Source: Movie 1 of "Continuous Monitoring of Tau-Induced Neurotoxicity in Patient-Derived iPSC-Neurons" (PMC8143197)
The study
The authors make neurons from human patient-derived iPSCs that carry a fluorescent tau reporter, add brain lysate containing misfolded tau "seeds" to the medium, and follow single cells for a week to track the reporter and cell survival.

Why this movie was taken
It is a single-cell example from the live-imaging assay. The neurons come from a familial Alzheimer's disease donor line (PSEN1 L435F). Imaging begins within 2 h of adding 10 µg of brain lysate from rTg4510 mice, which overexpress P301L mutant human tau. Cyan: TauRD-YFP, the tau repeat domain reporter, which is designed to clump only if tau seeds are present. A related figure shows saturated reporter signal as white; whether this applies here is not stated. Red: NucSpot 650 nuclear dye, faint in living nuclei and bright after cell lysis. DNase was added to digest dead nuclei. Epifluorescence, 10× objective, one image every 2 h; printed clock 0 to 168 h. Single panel; no scale bar.

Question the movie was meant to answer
After tau seeds are added, does the distribution of the tau reporter in a neuron change, where and when, and what is the fate of the cell?

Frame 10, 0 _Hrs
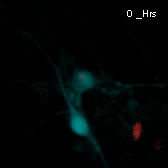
Two human neurons are making TauRD-YFP, a fragment carrying tau's repeat domain, the part that normally binds microtubules and also forms the core of tau filaments. The fragment normally stays soluble. Misfolded tau from the lysate must be taken up, probably by endocytosis, and then reach the cytosol, where it could template reporter molecules into aggregates. The experiment tests whether that conversion occurs in neurons with a PSEN1 mutation, where in the cell it begins, and whether the cell survives it.

For now, less than about 2 h after seed addition, the reporter appears soluble: it fills the somata smoothly and thins out into the neurites, with no clear reporter inclusions. The brighter neuron is spindle-shaped, with a process leaving each pole, and the rounder neighbour is dimmer, probably because it expresses less reporter or lies slightly out of focus. Neither has the strong NucSpot signal of a lysed cell, and their intact shapes suggest both are alive. A small pale spot over the dimmer soma includes some NucSpot signal, so it could be faint nuclear staining or overlying debris, and I would not call it a tau aggregate. Nearby, a strongly NucSpot-labelled nucleus marks a cell that had already died, too early to blame on seeded aggregation.

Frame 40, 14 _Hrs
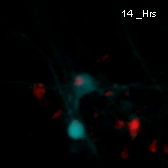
The brighter neuron is drawing its soma into a compact ball, with TauRD-YFP increasingly confined there. Its tapered cell body shortens gradually over the first 10 h; by 14 h it is nearly round and somewhat brighter, while both processes have dimmed. This could be early reporter conversion in the soma, depleting the soluble pool in the neurites, but rounding and process thinning under stress would also concentrate soluble reporter. With no discrete inclusion resolved at 10×, I would not call aggregation yet. The neighbour's reporter remains diffuse and its soma keeps its shape.

NucSpot signal rises at many sites, most noticeably from about 6 h, and the already dead nucleus brightens too. That suggests the dye is still loading, so these need not all be new deaths. The spot over the dimmer soma strengthens in the same way, but it is small and off-centre, probably debris or a neighbouring nucleus. The rounded neuron lacks strong nuclear staining, so it has apparently not lysed.

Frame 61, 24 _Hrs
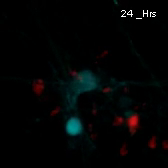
The brighter neuron has settled into a rounded state: the shape change was nearly complete by 14 h, and for the next 10 h its soma stays a smooth, compact ball about as bright as before, while the process below it fades further. It still lacks strong NucSpot staining, so it has probably not lysed; a ruptured cell would be expected to lose soluble TauRD-YFP within one or two frames. Long retention would also fit reporter locked into a soma-filling aggregate, but the even signal cannot separate that from soluble reporter in a shrunken cell.

The neighbour shows no seeding response yet, its reporter remaining diffuse through the soma and into its processes. The NucSpot-positive spot over it splits in two around 20 h, and one piece sits at the soma's edge by 24 h, which favours debris over its own nucleus. Most other NucSpot signals now hold roughly steady, supporting dye loading, rather than a wave of deaths, as the main cause of the earlier rise.

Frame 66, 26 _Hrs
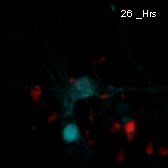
Neither neuron shows a clear seeding response over these 2 h. The rounded neuron keeps TauRD-YFP in a smooth, compact soma of similar size and brightness, still without the strong NucSpot signal expected after lysis, so its contracted state is stable on this timescale. All cells and debris are displaced together, which is stage drift rather than migration.

The neighbour's reporter looks slightly more uneven, with a faintly brighter strip at the lower edge of its soma and a patchier process toward the rounded cell. Early aggregates could begin this way, but the difference is small and blocky, within what focus and compression can produce. It would have to persist and brighten, while the surrounding diffuse reporter dims, to indicate recruitment of soluble TauRD-YFP into an inclusion. The NucSpot-positive pieces beside this soma keep their positions relative to it, and its intact outline and retained reporter suggest that it is still alive.

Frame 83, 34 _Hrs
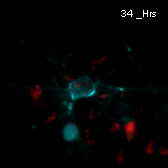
The dimmer neuron is now converting its soluble TauRD-YFP into inclusions, beginning in the soma. The strip I doubted at 26 h was probably the start: it brightens at 28 h, is a sharp crescent by 30 h, and by 34 h reporter lines much of the lower and side margins of the cell body. The soma's interior dims meanwhile, as expected if growing aggregates recruit soluble reporter from the cytosol; refocusing could sharpen the edge, but nearby NucSpot-positive debris looks little changed. The interior darkening probably reflects the nucleus, with aggregates packed in the cytoplasm around it.

Bright patches also appear in its processes, clearest from 32 h, after the somatic crescent. They could be spreading aggregate or separately seeded sites. The neuron still lacks strong nuclear NucSpot staining, so it is apparently alive.

The rounded neuron has no comparable inclusion, but its smooth soma loses about a fifth of its reporter signal from 26 to 34 h and its bright area contracts. A rise in NucSpot does not accompany this, so slow leakage or reduced synthesis is likelier than sudden lysis. A reporter-rich spot moves along a distant neurite until about 30 h, then stalls, perhaps a growth cone or transported cargo.

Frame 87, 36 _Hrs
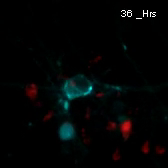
The converting neuron keeps consolidating its TauRD-YFP into inclusions in the cytoplasm. The lower and side margins of the soma remain bright, and an oval region inside, probably the nucleus, now stands out as darker. A soluble fragment this small can usually diffuse into nuclei, so this clearing would fit aggregates in the cytoplasm draining the shared soluble pool, although sharper focus could add to the contrast. The brightest stretch now sits slightly farther up the margin, toward the exit of one process, which could be local growth or rearrangement of the aggregate.

In the process toward the rounded cell, the patch tightens into a distinct rod, as expected of a growing inclusion. The spot in the opposite process instead dims and elongates in place, so it may be less stable, or partly out of focus.

The dark interior shows no strong NucSpot staining, so the neuron apparently survives with a substantial aggregate load. The rounded neuron continues to shrink and fade, by roughly 7% in these 2 h, still smooth and without a NucSpot rise. The distant neurite spot remains stalled.

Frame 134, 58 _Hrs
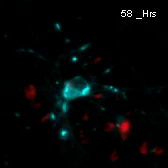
The converting neuron keeps adding TauRD-YFP to its somatic inclusions and remains apparently alive. The aggregates thicken most at opposite sides of the cytoplasm, while the probable nucleus stays dark and without strong NucSpot. This reporter gain probably combines recruitment with continued synthesis.

The rounded neuron declines gradually and only then condenses. Its smooth soma keeps shrinking and fading until, at 44 h, about half of its 24 h reporter signal is left; between 46 and 50 h a bright punctum sharpens inside the small remnant. Its earlier signal was therefore probably mostly soluble, not a soma-filling aggregate. A loss spread over some 20 h fits slow leakage, or degradation outpacing synthesis, better than lysis at one moment. The late punctum could be seeded condensation or an insoluble core exposed as the soluble pool drains. No NucSpot flash marks its death and only faint signal appears beside it, but DNase could remove a dead nucleus, so its fate is uncertain.

From about 50 h, puncta multiply along surrounding neurites and bead the converting neuron's process, although their cell of origin is often unclear. Some are mobile: the distant spot I called stalled has moved by 38 h.

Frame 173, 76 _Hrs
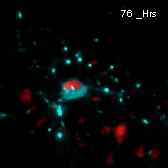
The converting neuron loses membrane integrity between 74 and 76 h: strong NucSpot now fills an oval in its soma, largely where the interior had been dark, and no other dark, unstained region remains. That supports the stained oval being this cell's own nucleus rather than a dead one lying over it. Death by the assay's criterion follows the first somatic inclusion by nearly two days, so this neuron tolerated its aggregates for a long time. The order fits aggregate toxicity, but one cell without an unseeded control cannot prove cause.

The soma changes before it lyses. Its inclusions redistribute along the margin by 66 h and break into separate clumps by 70 to 72 h, while the pale area over the nucleus shrinks, probably a sign of failing cell structure. After lysis the soma keeps about nine tenths of its TauRD-YFP, dimmer and more even. Soluble reporter should leak out, so the remainder is probably largely insoluble. In the study's other movies of PSEN1 neurons, cells with aggregates at their NucSpot flash also typically keep most of their reporter.

Along surrounding neurites, puncta multiply and round up while the signal between many of them fades, consistent with further conversion or neurite fragmentation. The rounded neuron's bright core persists.

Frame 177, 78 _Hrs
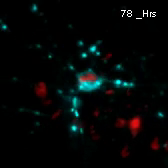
The lysed neuron's neurites are probably collapsing toward its cell body, leaving TauRD-YFP aggregates as remnants. On the side away from the rounded neuron's core, puncta that were spread out at 76 h now form a short bead row closer to the soma, and several others nearby also appear to move inward. NucSpot-positive debris shifts only with the stage, so drift cannot explain this. Loss of cytoskeleton and adhesion would produce such retraction, although matching individual puncta across 2 h is uncertain.

Nuclear NucSpot dims and its outline flattens, consistent with DNase reaching DNA through the ruptured membrane, though focus may contribute. The somatic reporter instead looks brighter, with clumps again visible at opposite margins. A lysed cell should make little new reporter, so compaction or refocusing is likelier; the evenness I noted at 76 h probably did not mean the clumps had dispersed. Their persistence supports insoluble aggregates outlasting the cell.

The rounded neuron's core dims slightly, while fragments below it look brighter.

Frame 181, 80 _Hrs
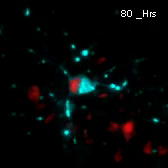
The lysed neuron's contents are still reorganising. Allowing for stage drift, its NucSpot-positive nucleus shifts from one flank of the soma to the end opposite the beaded process and turns upright. TauRD-YFP meanwhile goes from a crescent under it to a bright, compact wedge. Probably the consolidating aggregate displaces the nucleus, or a collapsing cytoskeleton lets both slide. Movement of this kind does not require a living cell. The total reporter over the soma rises only a few percent from 78 h, so the brighter wedge is mostly compaction of material already there.

The retained reporter does not count against lysis: in the study's other movies, neurons with aggregates at their NucSpot flash often keep a dense reporter mass beside the stained nucleus for many hours. In Alzheimer brain, too, some tangles outlast their neuron [PMC10263274]. A dead nucleus lying over a living cell now looks unlikely, because no separate unstained nucleus shows in the soma.

NucSpot is also brighter again, which weakens my DNase reading. The collapse I suggested at 78 h does not continue: the bead row keeps its distance from the soma, with only its outer bead shifting. In the other process, small puncta align with the rod into a longer inclusion, perhaps by merging.

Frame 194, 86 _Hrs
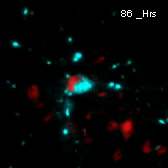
The lysed neuron's TauRD-YFP compacts further while its outer processes give way. The wedge becomes a rounder, brighter mass by 84 h. By 86 h it extends beneath the NucSpot-positive nucleus, whose upright outline becomes a cap along the aggregate's flank, as if deformed by it, though overlapping signals could look similar. The brightest area roughly doubles while the total over the soma rises only about 4%, so condensation explains most of the change; saturated signal makes that total a minimum. An insoluble mass settling inside a dead cell would look like this, so it does not reopen the time of death.

Several neurites appear to retract. The punctum on the thin process beside the nucleus reaches the soma's edge by 84 h as that process fades. In the row opposite, the outermost bead closes on its neighbours, while a large aggregate travels inward along a distant neurite. This revives the collapse I discounted at 80 h, although the inner beads hold their distance. Motor-driven transport, perhaps in neurites of other cells, could also contribute.

Two free-lying aggregates meet without clearly fusing. The long rod does not last: its soma-side half turns diffuse by 84 h, leaving a short piece.

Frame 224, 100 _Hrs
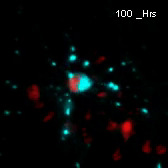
Reporter aggregates keep moving toward the converting neuron's soma, and at least one now looks transported rather than dragged by a wholesale retraction. The large distant aggregate advances unevenly, pausing around 92 h, passes a smaller punctum that barely moves by 94 h, and probably becomes the bright spot at the soma's edge at 100 h. Wholesale retraction should draw both in. Stop-and-go movement fits microtubule motors, probably dynein, and would require living cytoplasm, but not necessarily this cell's: neighbouring neurons' neurites may run over or beside a dead soma. Two overlapping neurites could also mimic the passing, and images 2 h apart show only net displacement. A second large aggregate approaches from the opposite side.

The two touching aggregates look like one at 90 to 92 h but later part, so they never fused, as expected of solid deposits.

In the soma, TauRD-YFP settles into a dense mass beside the NucSpot-positive nucleus, now upright again, so the earlier cap was transient. The total reporter barely changes until the aggregate arrives. NucSpot staining has lasted about a day despite DNase, which is not unusual: in the study's other movies the stain of dead neurons with aggregates commonly takes about a day to fall by half.

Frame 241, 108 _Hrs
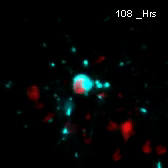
Peripheral TauRD-YFP aggregates keep arriving at the converting neuron's soma. The large aggregate beyond its upper flank moves inward from 102 h, touches the cell body at 106 h and is no longer separate at 108 h, when reporter arches from the somatic mass over the NucSpot-positive nucleus. The aggregate already at the soma's edge joins first and spreads along the margin. The soma's reporter signal rises over these hours, so material is added to it, or comes to lie over it, rather than merely passing by. On the opposite side the loosely paired aggregates advance, joined by a smaller punctum, while two nearby puncta barely move. Another punctum seems to run outward before turning inward, if it is the same one.

Selective and possibly reversing movement fits microtubule motors better than wholesale collapse, though individual neurites retracting could do some of this. Motors need ATP, but living neurites of neighbouring cells could supply it while crossing a dead soma, and puncta far from this neuron are mobile too. The traffic therefore does not show that this neuron is alive, and the lysis signalled at 76 h remains the best reading of its nucleus.

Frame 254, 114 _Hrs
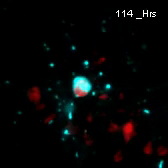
The converting neuron's soma receives more TauRD-YFP aggregates, again selectively. The inner member of the loose pair and the small punctum beside it vanish by 110 h, just as the cell body bulges on that side; the bulge is rounded off by 112 h. The outer member stalls, moving only with the stage, so the pair was never one solid deposit. A punctum farther up runs inward quickly until 112 h and then slows, and another leaves the nearby NucSpot-positive debris and reaches the soma's edge. Two puncta above the soma hardly move. This supports movement of individual aggregates over wholesale retraction, although separate neurites retracting, or neurites of other cells, remain possible.

Inside, the reporter mass spreads across the soma and overlaps the NucSpot signal, leaving only a cap along the lower margin where NucSpot appears alone. The nucleus is not shrinking or losing its stain: the strongly NucSpot-positive area grows by about a third over these 6 h. The aggregate probably lies over or under the nucleus, with both settling into a rounder, more compact cell remnant.

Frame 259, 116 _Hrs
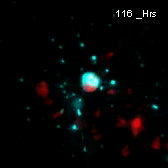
TauRD-YFP aggregates keep approaching the converting neuron, now from several sides at once, but none visibly enters. Judged against the NucSpot-positive debris, which marks the large stage drift, the outer member of the former pair resumes its approach after the pause I noted, and the punctum above it also steps inward. On the opposite side, a punctum apparently leaves its close neighbour and advances while the neighbour holds still, although matching such dim spots across 2 h is uncertain. The bright punctum just above the soma and the rounded neuron's remnants hardly move. Pausing and restarting supports motor-driven transport, but tension in separate retracting neurites could also be intermittent.

The aggregate that reached the soma's edge waits there without entering, so arrival does not mean immediate incorporation.

Inside, the arrangement is stable: a dense reporter mass overlaps most of the NucSpot signal, with NucSpot alone capping its lower side. The sliver of reporter below that cap is no longer distinct. The retained reporter says little about survival, since an insoluble mass can outlast the cell.

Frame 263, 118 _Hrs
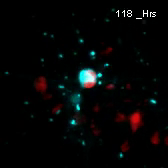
Another TauRD-YFP aggregate reaches the converting neuron's soma. After correcting for drift, the outer member of the former pair covers more than half a soma width in 2 h, yet the bright punctum above the soma and the aggregate waiting at the edge hold still. Such selective, variable-speed movement again fits motor transport, with retraction of a single neurite still possible. The newcomer stops just outside the soma, so two aggregates now wait there.

Inside, NucSpot again reaches up the flank facing them, overlapping much of the reporter, while pure reporter signal lies mainly on the opposite side. The nucleus and the aggregate have probably shifted relative to each other; the stain itself is not fading.

The small puncta beside the soma regroup, and farther out some seem to move away or newly appear, suggesting two-way traffic or other neurons' neurites; their origins are untraceable at this interval.

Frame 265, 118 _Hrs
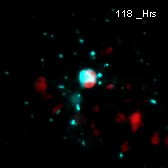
Neither neuron changes here, because the clock still reads 118 h and this is the same time point shown again, so no biological time has passed. The converting neuron has the same dense TauRD-YFP mass overlapping the NucSpot-positive area, and the same two aggregates sit just outside its soma. Their unchanged positions therefore cannot be taken as a pause in transport, a block to entry or evidence that the cell has died. The next time point has to show whether they enter the soma and whether the NucSpot stain and the reporter mass persist.

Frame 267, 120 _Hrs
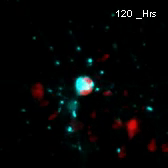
One of the two TauRD-YFP aggregates waiting beside the converting neuron apparently joins its soma. After correction for stage drift, the upper one is no longer separate and the soma bulges with reporter exactly there, while the lower one stays put. Disappearance and bulge together suggest docking or early incorporation rather than degradation. The soma's total reporter does not rise, so contact with its edge is as likely as true entry.

Inside, a reporter band now reaches that margin and separates NucSpot staining into upper and lower parts. Bright reporter crossing over the nucleus, or indenting it, is likelier than the nucleus having divided; fragmentation of a dead nucleus is also possible.

Elsewhere there is little movement. The bright distant rod, the aggregate above the soma and the rounded neuron's remnants hardly move relative to the NucSpot-positive debris. Puncta on the opposite side regroup, but cannot be matched reliably. Reporter retention is expected of an insoluble mass whether or not the cell is alive.

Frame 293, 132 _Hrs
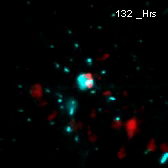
The converting neuron's remnant now shrinks. Its soma distorts at 122 h, and by 132 h it has lost about a quarter of its area and of its TauRD-YFP signal since 120 h, most of it by 124 h; NucSpot falls by about 40%. Nearby dead nuclei and a fixed punctum keep nearly the same brightness, so focus alone is unlikely to explain it. Loss or compaction of a dead cell body, with DNase slowly digesting exposed DNA, would fit. The reporter band still divides the remaining NucSpot signal.

Aggregates still approach, but none clearly enters. The large distant rod of TauRD-YFP sits still until 124 h, moves inward in steps until 130 h, then covers nearly one soma width by 132 h; the NucSpot-positive debris barely moves. On the opposite flank a punctum jumps toward the soma between 128 and 130 h and then stops. This stop-and-go movement fits motor transport, perhaps in other cells' neurites, though jerky retraction of single neurites remains possible. From 128 h a much larger reporter rod enters from beyond the field; its origin is unknown.

The aggregate waiting beside the soma touches it at 130 h but lies clear again at 132 h, so contact need not lead to incorporation.

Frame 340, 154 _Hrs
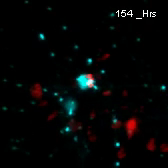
A TauRD-YFP rod beside the converting neuron visibly reverses. The rod reaches the flank where the waiting aggregate had been by 136 h, nears the soma at 142 h, lies about half a soma width farther out at 146 h, and is back by 148 h, touching the cell body by 154 h, while the NucSpot-positive debris holds still. Retraction alone should not push cargo outward, so opposing dynein and kinesin pulls fit, although the excursion lasts one time point and neurite slackening is possible. If motors move it, some cytoplasm here is alive, but it may belong to another cell's neurite.

The waiting aggregate is gone by 136 h. A similarly dim punctum appears beneath the soma and is farther off by 138 h; if it is the same one, it was passing by, perhaps in another cell's neurite. On the opposite flank, a punctum still for most of this interval disappears after 150 h, just as the soma points out on that side, suggesting docking.

A bright aggregate also approaches from outside the field from 146 h, but the huge rod has left. The soma's reporter mass stays nearly constant and its NucSpot weakens only slightly. A stable insoluble remnant explains that without survival.

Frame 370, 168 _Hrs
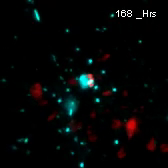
A TauRD-YFP aggregate now seems to leave the converting neuron's soma as well. A punctum appears at the soma's underside by 160 h, separates by 164 h and is probably the one about a soma width away at 168 h, when the soma has lost about a fifth of its area and reporter since 164 h. Shedding from a breaking-up remnant, kinesin-driven movement in a neurite, or an aggregate passing beneath the cell could look the same. The rod touching the soma at 154 h ends as a separate punctum.

Traffic remains stop-and-go: the aggregate from the far flank runs inward to 160 h, barely moves until 162 h, then advances. Another moves outward, returns, then meets an incoming rod at 164 h; joining and passing cannot be distinguished. Such movement is seen far from the soma too, so it shows living neurites in the culture rather than survival of this neuron.

Small puncta multiply beside the soma by 168 h, perhaps from aggregate fragmentation. Faint NucSpot nearby strengthens, possibly another compromised nucleus. After a week the neuron is a shrunken, dense reporter mass with a NucSpot-stained nucleus, most simply an insoluble aggregate outlasting the cell that made it.

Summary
Misfolded tau entering a neuron can template soluble TauRD-YFP into aggregates. At 0 h, two neurons carry diffuse reporter. The dimmer one stays diffuse until about 26 h, then forms a somatic crescent by 28 to 30 h. By 36 h cytoplasmic inclusions surround a dark region, probably the nucleus, as soluble reporter is depleted, and patches occupy its processes. The brighter neuron rounds by 14 h, shrinks and fades steadily from about 24 h to half its signal at 44 h, then leaves a bright core by 50 h. Puncta multiply along neurites from about 50 h.

Between 74 and 76 h strong NucSpot fills the dimmer neuron's dark nuclear region, after its inclusions redistribute. Most TauRD-YFP stays and compacts into a dense mass. Aggregates move toward it unevenly from about 86 h; some apparently join, while others stop or reverse, and many may lie in other cells' neurites. The soma loses about a quarter of its area and reporter from 120 to 132 h, and more by 168 h.

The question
Largely yes. In the dimmer neuron, reporter changes from diffuse (0 to 24 h) to a somatic rim and process inclusions (28 to 36 h), then a dense somatic mass (from 80 to 86 h). By the assay's criterion it lyses at 74 to 76 h, after carrying aggregates for nearly two days. Retained reporter does not contradict this: in the study's other movies of PSEN1 neurons, cells with aggregates at their NucSpot flash typically keep most of their reporter. A modest reporter gain after 76 h and nearby traffic are unusual or unexplained and leave some doubt. The brighter neuron shows no NucSpot flash, so its fate is uncertain. Without an unseeded control, this movie cannot show that seeds caused either outcome.

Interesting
1. Aggregates pause, pass slower neighbours and sometimes reverse near a NucSpot-positive soma (100 h; 142 to 154 h). Motors in living neighbours' neurites, or tension in dying ones, could do this; movement far from the soma shows that it is not special to this cell. I am moderately sure of the movement, less of its mechanism. Image every few seconds with sparse membrane labels, and inhibit dynein acutely.

2. The dimmer neuron converts visibly first, while the brighter one stays smooth until at least 40 h. Seed uptake or escape into the cytosol, rather than reporter level, may set the lag. Confidence is low with two cells, one already declining. Track labelled seeds and measure reporter level against conversion time in many neurons.

3. The reporter mass outlasts lysis by about 90 h, resembling the ghost tangles that remain after some neurons die in Alzheimer brain [PMC10263274]. Aggregates need not be what kills: in mouse models, neurons without tangles died more than three times as often as those with them [PMC11441076]. The persistence is clear, its effect on neighbours is not. Ask whether such remnants seed new neurons.

